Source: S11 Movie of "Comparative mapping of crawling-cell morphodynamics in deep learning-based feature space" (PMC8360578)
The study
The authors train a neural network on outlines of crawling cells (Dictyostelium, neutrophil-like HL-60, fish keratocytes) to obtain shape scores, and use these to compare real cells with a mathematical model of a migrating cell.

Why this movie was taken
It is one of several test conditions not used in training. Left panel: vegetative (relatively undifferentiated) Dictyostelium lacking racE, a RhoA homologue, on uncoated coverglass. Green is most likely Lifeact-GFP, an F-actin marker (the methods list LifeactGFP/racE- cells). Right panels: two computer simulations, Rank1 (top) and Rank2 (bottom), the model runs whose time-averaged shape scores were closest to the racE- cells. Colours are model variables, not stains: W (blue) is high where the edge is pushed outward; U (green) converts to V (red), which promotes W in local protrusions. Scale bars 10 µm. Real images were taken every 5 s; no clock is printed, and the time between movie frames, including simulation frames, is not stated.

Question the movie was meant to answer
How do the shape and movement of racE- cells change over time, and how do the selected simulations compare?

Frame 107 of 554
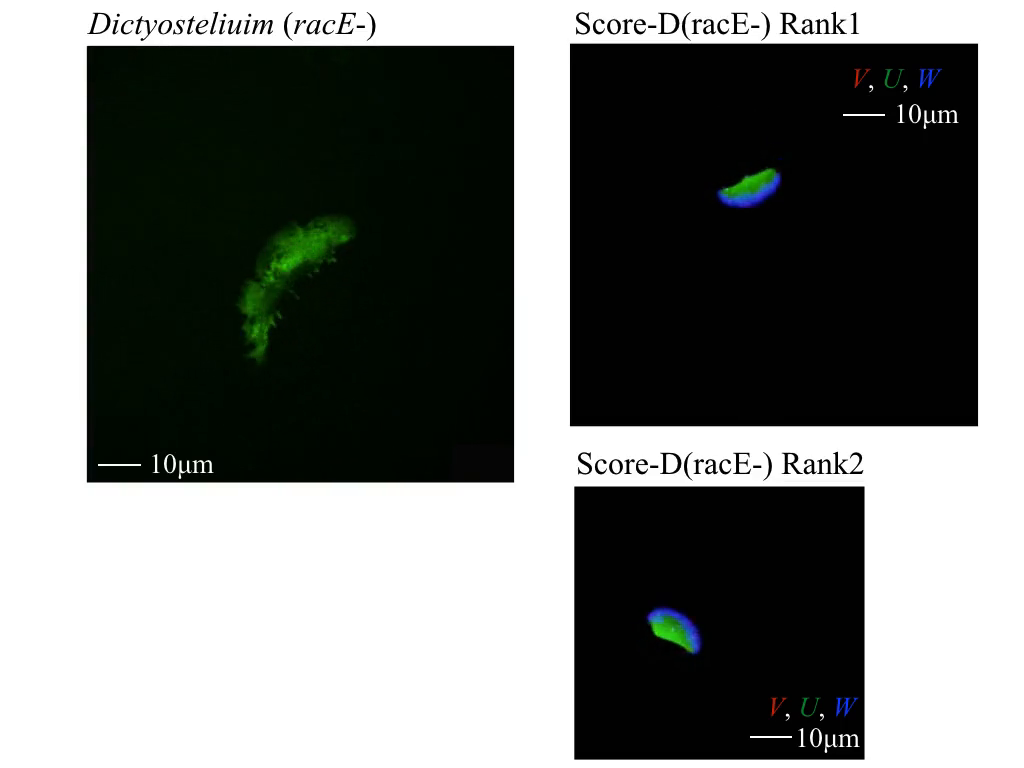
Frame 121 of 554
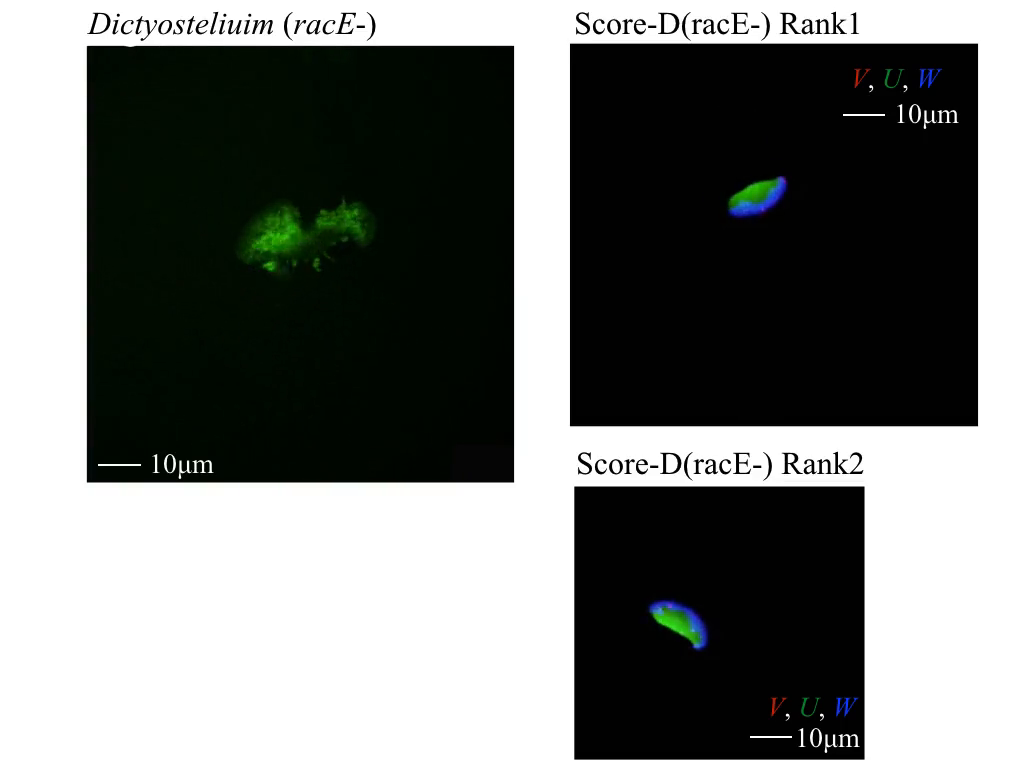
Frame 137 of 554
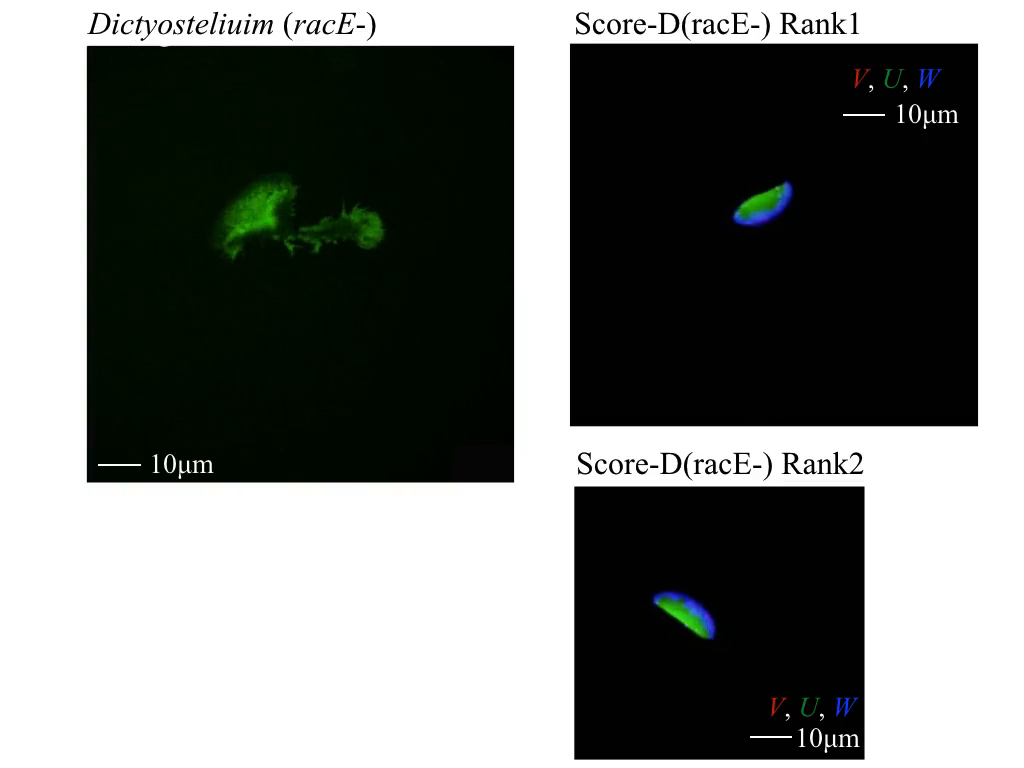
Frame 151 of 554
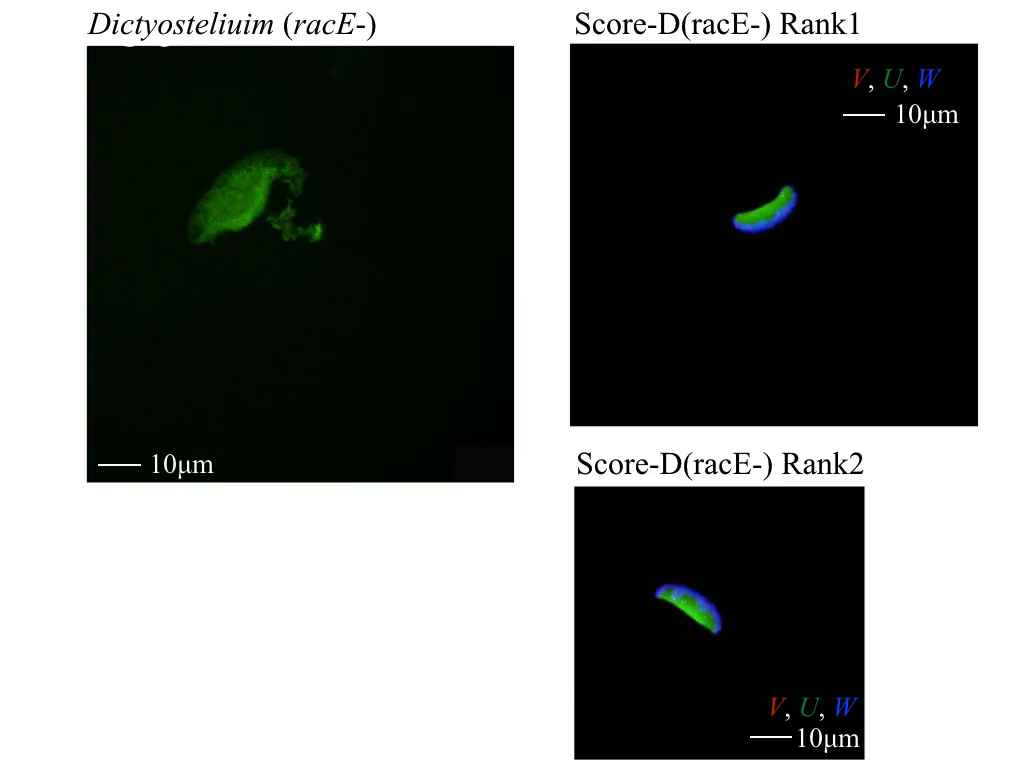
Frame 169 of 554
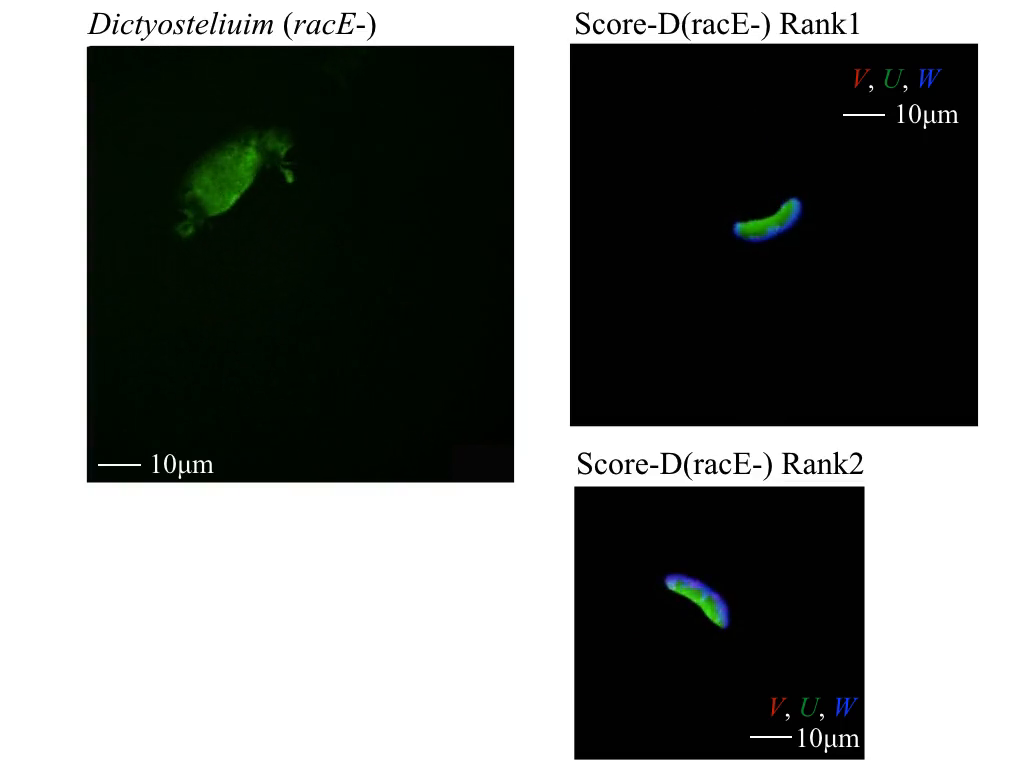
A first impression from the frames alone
Nearly complete self-division is reversed, with spread area apparently passing back from the losing lobe to the winner. Seen: two smooth-edged fronts move apart, the bridge thins until Lifeact barely shows it, then the smaller lobe collapses about 15 µm and its remnant rejoins the body. The larger lobe gains slightly more area than the smaller one loses. Established: traction-mediated cytofission, driven by opposed fronts, is known in large Dictyostelium cells, and RacE loss impairs cytokinesis. Inference: an attempt this advanced may still be reversible because a tether keeps both lobes under one pressure and membrane budget, so a slight imbalance lets one drain into the other. That would be winner-takes-all coarsening, not a tear. An alternative is that the lobe simply rounds up while the larger lobe spreads independently.

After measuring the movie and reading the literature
Crawling amoeba nearly splits, then withdraws one lobe
In one event in one crawling amoeba lacking RacE, the cell pulls into two lobes joined by a thin bridge, then the smaller lobe withdraws about 16 um to the main body, whose front shows no speed-up of the kind expected if the lobe's contents were pushing it outward.

This rests on one event in one cell. What made the lobe collapse, and whether anything crossed the bridge, cannot be tested here: there is no membrane, volume or myosin marker and no bridge cut.

The event is real. A large crescent-shaped RacE-null cell forms a notch in its front, and two lobes crawl apart. The bridge between them fades until its weakest point, at frame 149, is 8.6 grey levels, still about nine times background noise. The smaller lobe then withdraws about 16 um in roughly 35 s, at 5 s per distinct image as inferred from Methods and Fig 5F. Its remnant touches the body. A bright spot near the upper horn afterwards was not tracked, so rejoining is likely rather than proven.

From frame 139 to 154 the larger lobe gains 68-88 um2 and the smaller loses 52-76. The gain is the bigger in three of four segmentations, not in the one scaled to brightness, and a 15% brightness step falls at 139-141.

That near-balance does not show transfer. The larger lobe was already growing before the collapse in four of four segmentations. Its front did not speed up: 12.0 to 10.5 um/min, or 12.1 to 10.1 scaled. In both other withdrawals by this cell total area fell; in the one that could be divided, the arm lost 61 um2 and the body gained 24. Total area normally wanders by -49 to +72 um2 over 25 s.

Some results point the other way. Gross protrusion of the winner rose about 30%, because its front lengthened; the lobe could have fed that. Total area recovered here, unlike in the other withdrawals. Frame-to-frame changes are weakly opposed in three of four segmentations, and one of four gives -0.65 with a 10 s delay. Slow transfer through cell height therefore remains possible.

The best account is that one of two competing fronts failed and was withdrawn as an ordinary arm, about 70% likely.

Fig 5F shows what appears to be this cell at its two-lobed stage (245 s), then jumps to 415 s. The text reports occasional fragments, and its model lets one front win, though in the Rank1 run necks snap and pieces vanish. The nearest paper opened, PMC2645504, treats cells torn by multiple fronts; Flemming 2020 could not be opened. What remains new is one measured late reversal. Two other Dictyostelium movies, sampled sparsely, show none.

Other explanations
A. Loser drains into winner through a shared area/pressure budget (about 18%). For: endpoint balance; 30% rise in winner protrusion; recovery of total area; watershed lag-0 correlations -0.67, -0.63, -0.18, -0.52, -0.10, though those labels visibly jump between lobes, which creates anticorrelation. With a cut at the bridge: lag 0 -0.33, -0.15, +0.11, -0.21; lag+1 -0.12, -0.10, -0.20, +0.24; lag+2 -0.01, -0.33, -0.65, +0.11. The -0.65 is for delayed gain and stands in 1 of 4 segmentations. Against: no front acceleration (2 of 2), total area not held in 2 of 2 other withdrawals. With 14 steps and a hand-placed cut that changes form at 139, these correlations cannot exclude slow transfer through cell height.
B. Lobe lifts or rounds up rather than being withdrawn along the glass (about 9%). For: brightness step at 139-141, dim bridge, Lifeact is not an outline marker. Against: steady 16 um tip travel. Not separable without z data.
C. Lobe was severed and its remnant overrun or left at the horn (about 3%). For: threshold gap at 149; untracked spot at 161-166. Against: bridge signal above noise at every image measured and contact with the body at 155-158.

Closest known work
Nearest opened: PMC2645504 (passages): multiple leading edges tearing Dictyostelium cells outside the cell cycle (cytofission), and a model for it. Same: opposed fronts pulling a cell apart. Differs: no reversal of an advanced split in the passages read. 
PMC8360578 (source, opened): same cell at the split stage, fragmentation reported, front competition in the model; no reversal or areas. 
PMC9563996 (opened, passages): fan-shaped cells with unstable and collapsing actin waves; cites wave-driven cytofission. Precedent for a front failing, not for a tethered lobe. 
PMC5636814 and PMC7156592 (opened, passages): surface area constant in agar-flattened migrating cells, about +20% in division; wrinkles complicate unflattened cells. They concern total surface, not spread area. 
PMC8727941 (opened, passages): keratocyte-like gmfA-null cells; no reversed split seen. PMC8666840 (opened, passages): traction in fan-shaped cells. PMC12824319 (opened, term search): nothing relevant. 
Not opened: Flemming 2020, PMC7104017, refused; it is the likeliest place for failed fissions. What is left as new: one measured example of late reversal in a RacE-null cell, not a mechanism.

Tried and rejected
Watershed lobe labels: boundaries jump, replaced by a hand-placed cut, which itself changes form at 139 and may contribute to the 136-139 drop of the smaller lobe. Integrated Lifeact as a transfer measure: rejected for the 15% brightness step; saturation counts in a check were contaminated by the white margin. First scale-bar readings failed; corrected from a check. Body/tail split for 101-124 by opening jumps, so only total area is used for that withdrawal. Tracking the spot at 161-166 was not done. Cell panel is frozen after about 211. Nine searches found no reversed cytofission in the open collection, which is not proof of absence. My earlier wording that the endpoint gain exceeded the loss, that the smaller lobe was constant before collapse, and that no piece remained after 161 was too strong and is corrected here.

